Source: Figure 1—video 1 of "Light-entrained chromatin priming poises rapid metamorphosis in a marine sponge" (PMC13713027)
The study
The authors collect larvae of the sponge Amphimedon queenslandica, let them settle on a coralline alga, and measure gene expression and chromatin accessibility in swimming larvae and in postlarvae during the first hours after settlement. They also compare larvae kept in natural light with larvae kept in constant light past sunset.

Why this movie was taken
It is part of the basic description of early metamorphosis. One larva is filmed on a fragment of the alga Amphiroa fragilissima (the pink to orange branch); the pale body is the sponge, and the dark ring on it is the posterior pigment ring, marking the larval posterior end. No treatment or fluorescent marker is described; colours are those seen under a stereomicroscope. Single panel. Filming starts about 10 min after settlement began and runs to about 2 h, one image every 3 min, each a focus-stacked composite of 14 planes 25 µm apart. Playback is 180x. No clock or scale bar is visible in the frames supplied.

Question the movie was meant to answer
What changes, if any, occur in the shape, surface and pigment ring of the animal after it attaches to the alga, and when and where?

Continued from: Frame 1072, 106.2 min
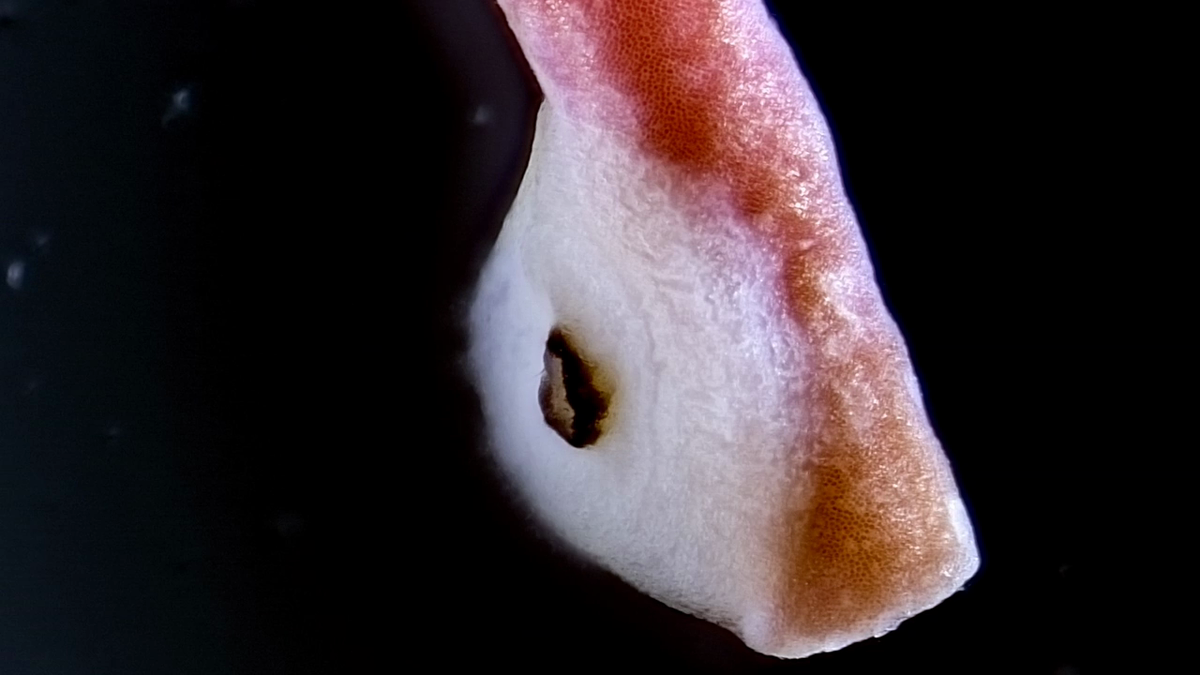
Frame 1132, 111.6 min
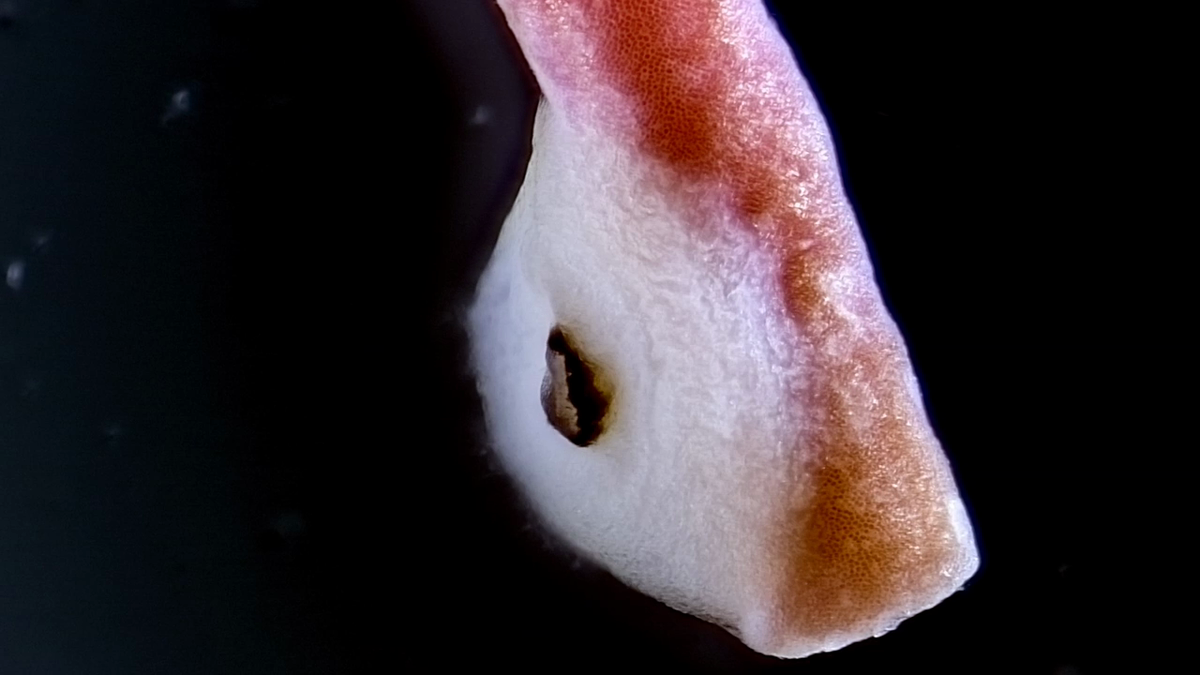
The postlarva is holding its overall form while its pigment ring fades on one side. The ring keeps its length and sinks by only about a fortieth of it, the outer contour hardly moves and the contact edge barely creeps, so the slowdown in sinking from my last note continues.

Within the ring, the free-side wall becomes thinner and greyer along its middle, and the pale interior shows as a cleaner strip without clearly widening. The ring's darkest area falls by about a tenth. Pigment cells there may be losing pigment, shifting or loosening, or the wall may be turning slightly so that less pigment is seen edge-on. The body-side wall stays dark and its brown fringe shows no visible shedding.

The lip's fringe remains tufted at the upper shoulder and looks more ragged toward the lower flank, where faint flecks now lie just outside the contour. This supports surface cells loosening or material being released, although neither is resolved. Fine wrinkles persist nearer the alga.

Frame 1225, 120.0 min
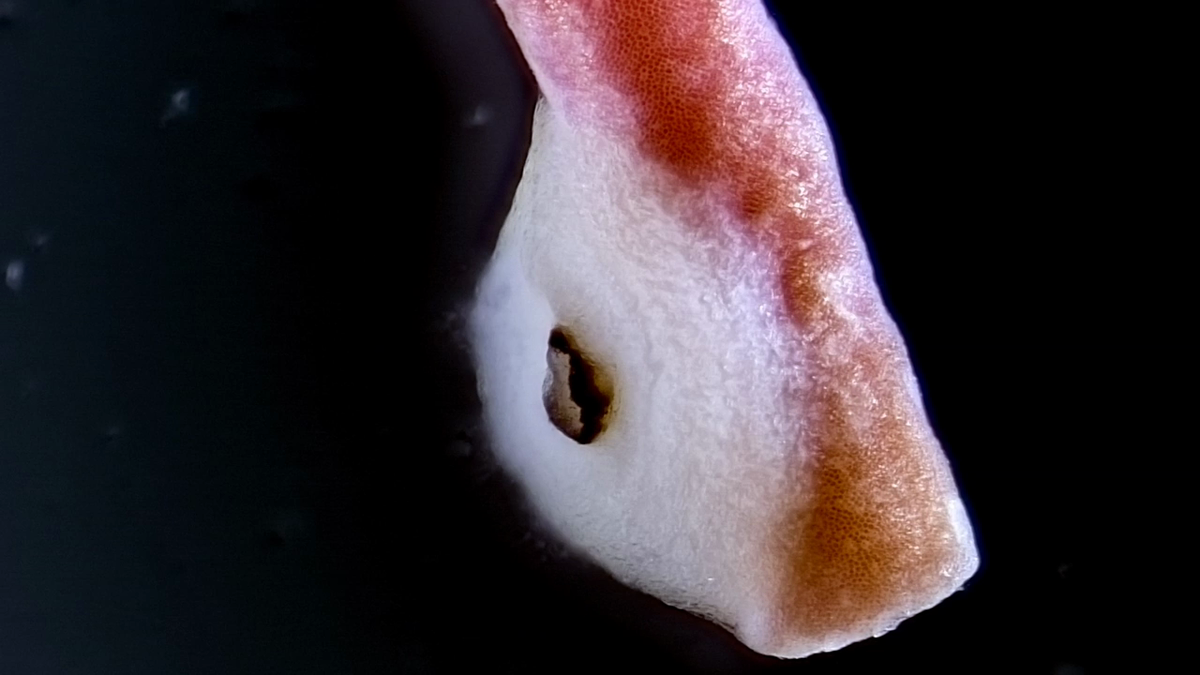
The postlarva ends the filmed period with its flattened form holding and its pigment ring fading unevenly. The ring's free-side wall loses more of its dark band, so the pale area beside the jagged, still dark body-side wall looks wider, while the ring's length and depth barely change. The darkest part of the ring shrinks by about another tenth, and is now roughly 30% smaller than at 90 min. Ring cells on the free side may be losing pigment, moving away or loosening, or that wall may be turning to expose more of the recess. Resorption of the ring is a standard sign of metamorphosis in this species (PMC5118744), which makes real pigment loss plausible, but no pigment visibly disperses.

The lip's contour is nearly static, and the lower contact still creeps slightly along the branch. The lip's edge remains fuzzy, and more pale flecks collect outside it at the shoulder and lower flank, compatible with shed cells, mucus or ciliary remnants. The furrow and mottled wrinkles toward the alga persist.

By about 2 h, the animal has therefore lost its larval shape and smooth surface, and its projecting ciliary tuft is no longer visible, but it retains a deformed, sunken pigment ring. Remodelling of the larval posterior pole visibly lags behind attachment and flattening.

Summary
The *Amphimedon* postlarva remodels from its attached anterior side toward its posterior pole. It has no muscle, so adhesion, cell movement and epithelial contractility probably supply the force.

- 10–28 min: it widens at its base and shortens slightly, with the pigment ring compact and its long cilia projecting.
- 28–50 min: its smooth surface breaks into folds, opaque tissue withdraws to leave a thin wrinkled skirt over the alga, and the posterior pole is carried rapidly toward the branch.
- 50–71 min: the pole sinks behind a raised lip, the ciliary tuft loses its outward reach, opaque tissue moves back over the skirt, and the folds merge into a low dome while the ring becomes irregular and opens wider.
- 71–120 min: overall form is nearly stable. After a short pause the ring sinks slowly and steadily from about 75 to 102 min, then almost stops. The lip swells and partly subsides, the surface turns finely grained, and the ring loses dark area.

The contact with the alga keeps spreading, from about 3.2 to 3.8 ring lengths by 32 min and about 4.6 by 2 h. The upper end pauses between about 32 and 58 min while the lower end advances steadily.

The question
The movie answers this clearly for gross shape and surface, and partly for the ring. After attachment, the animal changes from a smooth, tapered larva (10 min) to a folded, compacting body with a basal skirt (39 min), then to a low wrinkled dome (66 min) and a finely grained one (120 min). Change begins at the base and spreads posteriorly, fastest between about 28 and 60 min.

The pigment ring travels about two of its own lengths, some four fifths of it by 60 min, but keeps its compact form until about 55–60 min. It then becomes jagged, widens until about 94 min, and becomes unevenly dark (90 and 120 min), while staying within about 15% of its original length. It has not disappeared by 2 h. One animal and one viewing angle cannot separate ring breakdown from tilt, or identify the cells involved.

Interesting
1. The ring fades unevenly. Its darkest area shrinks by about 30% between 90 and 120 min; the free-side wall loses much of its dark band, while the body-side wall stays thick. Ring cells may lose pigment, lose contact or leave locally; ring resorption is a standard sign of metamorphosis in this species (PMC5118744). I am fairly sure of the asymmetry but unsure of the cause. Imaging from directly above the pole, with junction and cell-death labels, would exclude tilt.

2. The pole changes from riding the body to sinking into it, while the upper flank swells. Until about 75 min the surface between ring and alga moves toward the branch at least as far as the ring. By about 90 min that surface stops, then slips back slightly, yet the ring keeps sinking until about 102 min. The upper flank bulges outward from about 76 min, peaks near 98 min, then falls back. Infolding of the pole, with inner cells or fluid shifting as the flanks contract, would fit, but the bulge and the sinking do not always coincide and rotation could contribute. Three-dimensional volume imaging, with and without a myosin inhibitor, would test this.

3. Coarse wrinkles give way to grain, and the lip becomes fuzzy and gathers flecks. Epithelial cells may be rounding, moving inward, dying or secreting material; in *Amphimedon*, some labelled larval epithelial cells lose their cilia, enter the body and change fate, while many others die by apoptosis (PMC4021757). I am fairly sure of the texture change and the flecks but not their origin, and defocus may add to the fuzz. Tracking labelled epithelial cells and staining cilia and mucus would help.

